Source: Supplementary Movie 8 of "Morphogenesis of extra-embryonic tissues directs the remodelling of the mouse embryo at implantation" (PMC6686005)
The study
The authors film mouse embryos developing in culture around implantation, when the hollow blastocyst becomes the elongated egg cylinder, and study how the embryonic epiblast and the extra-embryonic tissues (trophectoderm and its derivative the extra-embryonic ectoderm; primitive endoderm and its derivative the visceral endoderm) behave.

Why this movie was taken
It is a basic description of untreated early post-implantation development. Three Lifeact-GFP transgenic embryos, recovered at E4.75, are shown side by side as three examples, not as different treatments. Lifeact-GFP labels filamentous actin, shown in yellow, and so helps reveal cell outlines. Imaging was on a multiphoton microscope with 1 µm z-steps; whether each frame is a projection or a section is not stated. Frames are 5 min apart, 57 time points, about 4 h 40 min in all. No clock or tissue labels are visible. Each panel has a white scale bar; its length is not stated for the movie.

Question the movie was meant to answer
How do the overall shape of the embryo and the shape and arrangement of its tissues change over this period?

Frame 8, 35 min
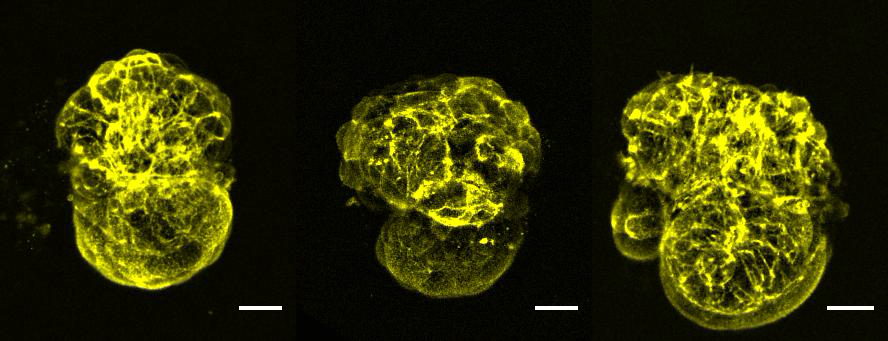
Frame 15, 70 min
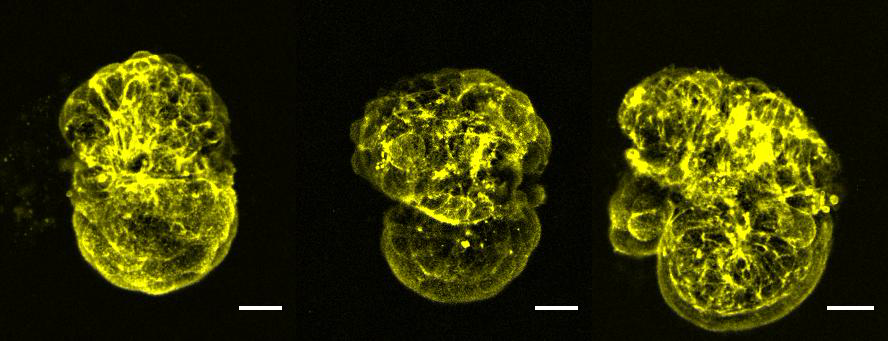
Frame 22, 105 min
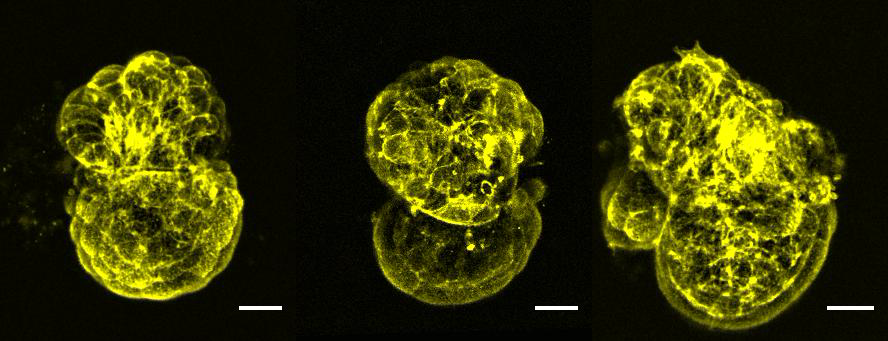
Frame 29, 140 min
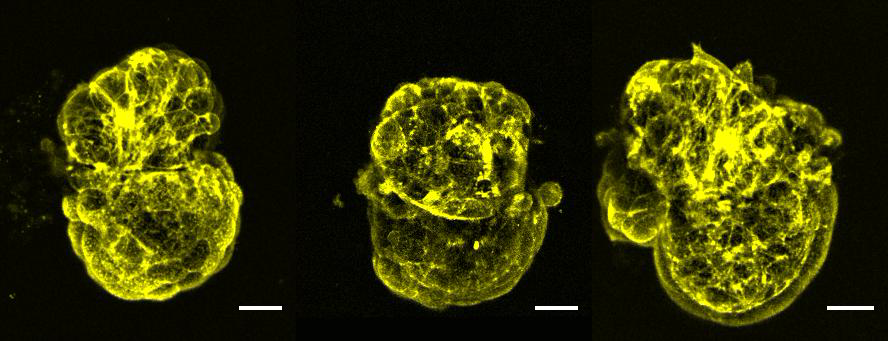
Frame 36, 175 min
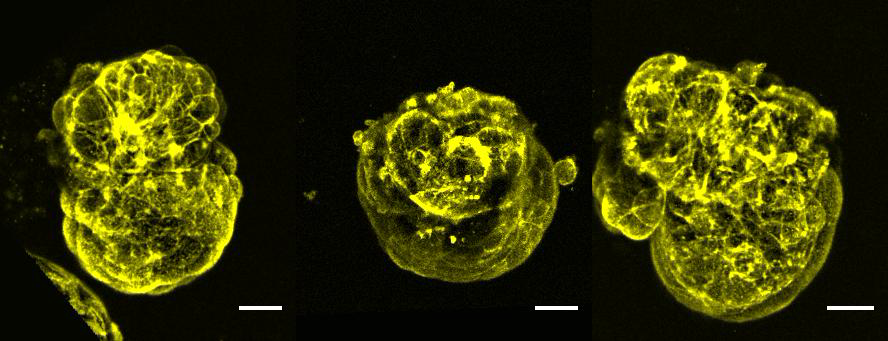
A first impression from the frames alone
A broad annulus of F-actin appears to resolve into two poles and then one star-shaped focus. Frames: at 40-60 min the dense F-actin is an oval, partly hollow band around a granular core, clearest at 45 min. By 70-85 min it is two dense poles, which close up from 95 min and form one star with radiating boundaries by 135-140 min. The notes begin with two patches and miss the annular stage. Inference: the annulus could be the rim of an apical surface or shallow pit seen obliquely, closing like a purse string. Two neighbouring foci fusing, or an overlap of layers, would look similar.

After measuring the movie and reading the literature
Actin patches reduce to one, closure unproven
In one mouse embryo an open, C-shaped patch of actin in the extra-embryonic tissue breaks into two bright masses and one is left, but the patch widens before it shrinks, which does not fit a ring steadily drawing shut.

Around implantation the trophectoderm over the epiblast becomes the extra-embryonic ectoderm. The source paper argues that its cells narrow their apical surfaces and the tissue folds inwards. The first reader saw a ring of actin in the third embryo that split into two poles and closed into one star, like a purse string. The tests that would decide this, depth, an apical marker, myosin and recoil after cutting, cannot be run on this movie.

What is seen, in one of three embryos, is a bright actin domain that grows between 30 and 65 min. It is C-shaped around a dim core, has two main masses at 75-85 min, and leaves one star at 130-150 min, which fades by 155-160 min. Embryo brightness is steady.

A closed ring is not shown. The domain is open. A ring template scores 44-69 at the site, below the best elsewhere in the embryo (71-78) and below its own score before the event (80), though it detects an implanted ring (113). Against this, the site ranks in the top 1-6% of positions, so a partial ring exists.

Steady closure is not shown either. Between 45 and 100 min the two masses separate, from 34 to 48 pixels, while the spread of the domain holds at 20-23 pixels. From 100 to 115 min the spread does fall, to 17 pixels, and the separation to 40, with a brighter bridge between the peaks. That partial approach speaks for merging or contraction. But the last step is abrupt: at 125-130 min the left focus stays in place while the right one moves off and fades. Loss, dispersal or tilting away of one focus fits this best; fusion remains possible. Saturation limits any claim about concentration.

None of four other movies shows the sequence, but two are earlier stages and two use another marker, so they are weak tests. A central focus without a ring appears in embryo 1 and in the Movie 10 control. My comparison with ROCK-inhibited embryos did not discriminate.

The ordinary reading is sufficient. The paper plots shrinking apical area in this embryo, and its fixed embryos show dense central actin in folding tissue and a star in the egg cylinder. PMC10157138 films actin gathering in the centre of this tissue, but attributes it to polarity inversion and questions folding in intact embryos. This movie cannot choose between them.

What is left as new is one unreplicated sequence of a C, two masses and one survivor. The 2018 rosette paper from the same group (cited) is unread and may describe it.

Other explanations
1) Purse-string closure of a rim. About 0.07. For: partial ring ranking in the top 1-6% of positions, spread falls at 100-115 min. Against: open band, masses separate from 34 to 48 px during the supposed closure, abrupt final loss. Recoil, myosin and depth untested.
2) Fusion of two neighbouring foci. About 0.15. For: saddle rises to 231 and bright bridge at 110-125 min, separation 48 to 40 px. Against: left focus stands still and the right one moves off and fades at 125-130 min.
3) Layer overlap or rotation alone. About 0.15. For: no depth in the movie, embryo 2 plainly rolls, embryo 3's upper right outline changes. Against: axis moves only about 6 degrees in the plane, rise in bright area is large and lasting. Tilt in depth untested.
Polarity inversion rather than folding (PMC10157138) is not a separate rival here: both models predict central actin.

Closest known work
Nearest: PMC10157138 (opened). Same: Lifeact-GFP films of mouse ExE with cortical actin accumulating in the centre as a new apical domain. Differs: argues for polarity inversion, and that folding in embryos stripped of Reichert's membrane may be damage; no annulus or two-mass stage in passages read. Left as new: only the untested C-shape, two-mass and loss sequence in one embryo. 
PMC6686005 (source, opened): same embryo, apical constriction and folding; no annular stage in passages read. 
PMC8826647 (opened): apical actin and active myosin in polar trophectoderm before invagination; no annulus in passages read. 
PMC3991392 (abstract only): epiblast rosette. 
Christodoulou et al. 2018 (multiple rosettes), cited in a check, was not found in PMC searches and is unread; it may describe this more closely.

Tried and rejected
First ring-template run returned nothing (presumably timed out), replaced by checks. In a check the site ranked at or above the 99th percentile in nearly all frames, before, during and after the event, so it is not specific. The 12-sector count scored high before the event too. Focus contrast in Movie 10 did not separate ROCK-inhibited embryos (1.6-3.1) from control (2.3-2.7), because it picked bright rim tissue; it gives no support to ROCK dependence of the focus. Peak identity jumps between sub-peaks, so the domain's spread was added. My first statement that the masses never approach was too strong: a check shows a partial late approach. Scale bar detection failed, so distances are in pixels.

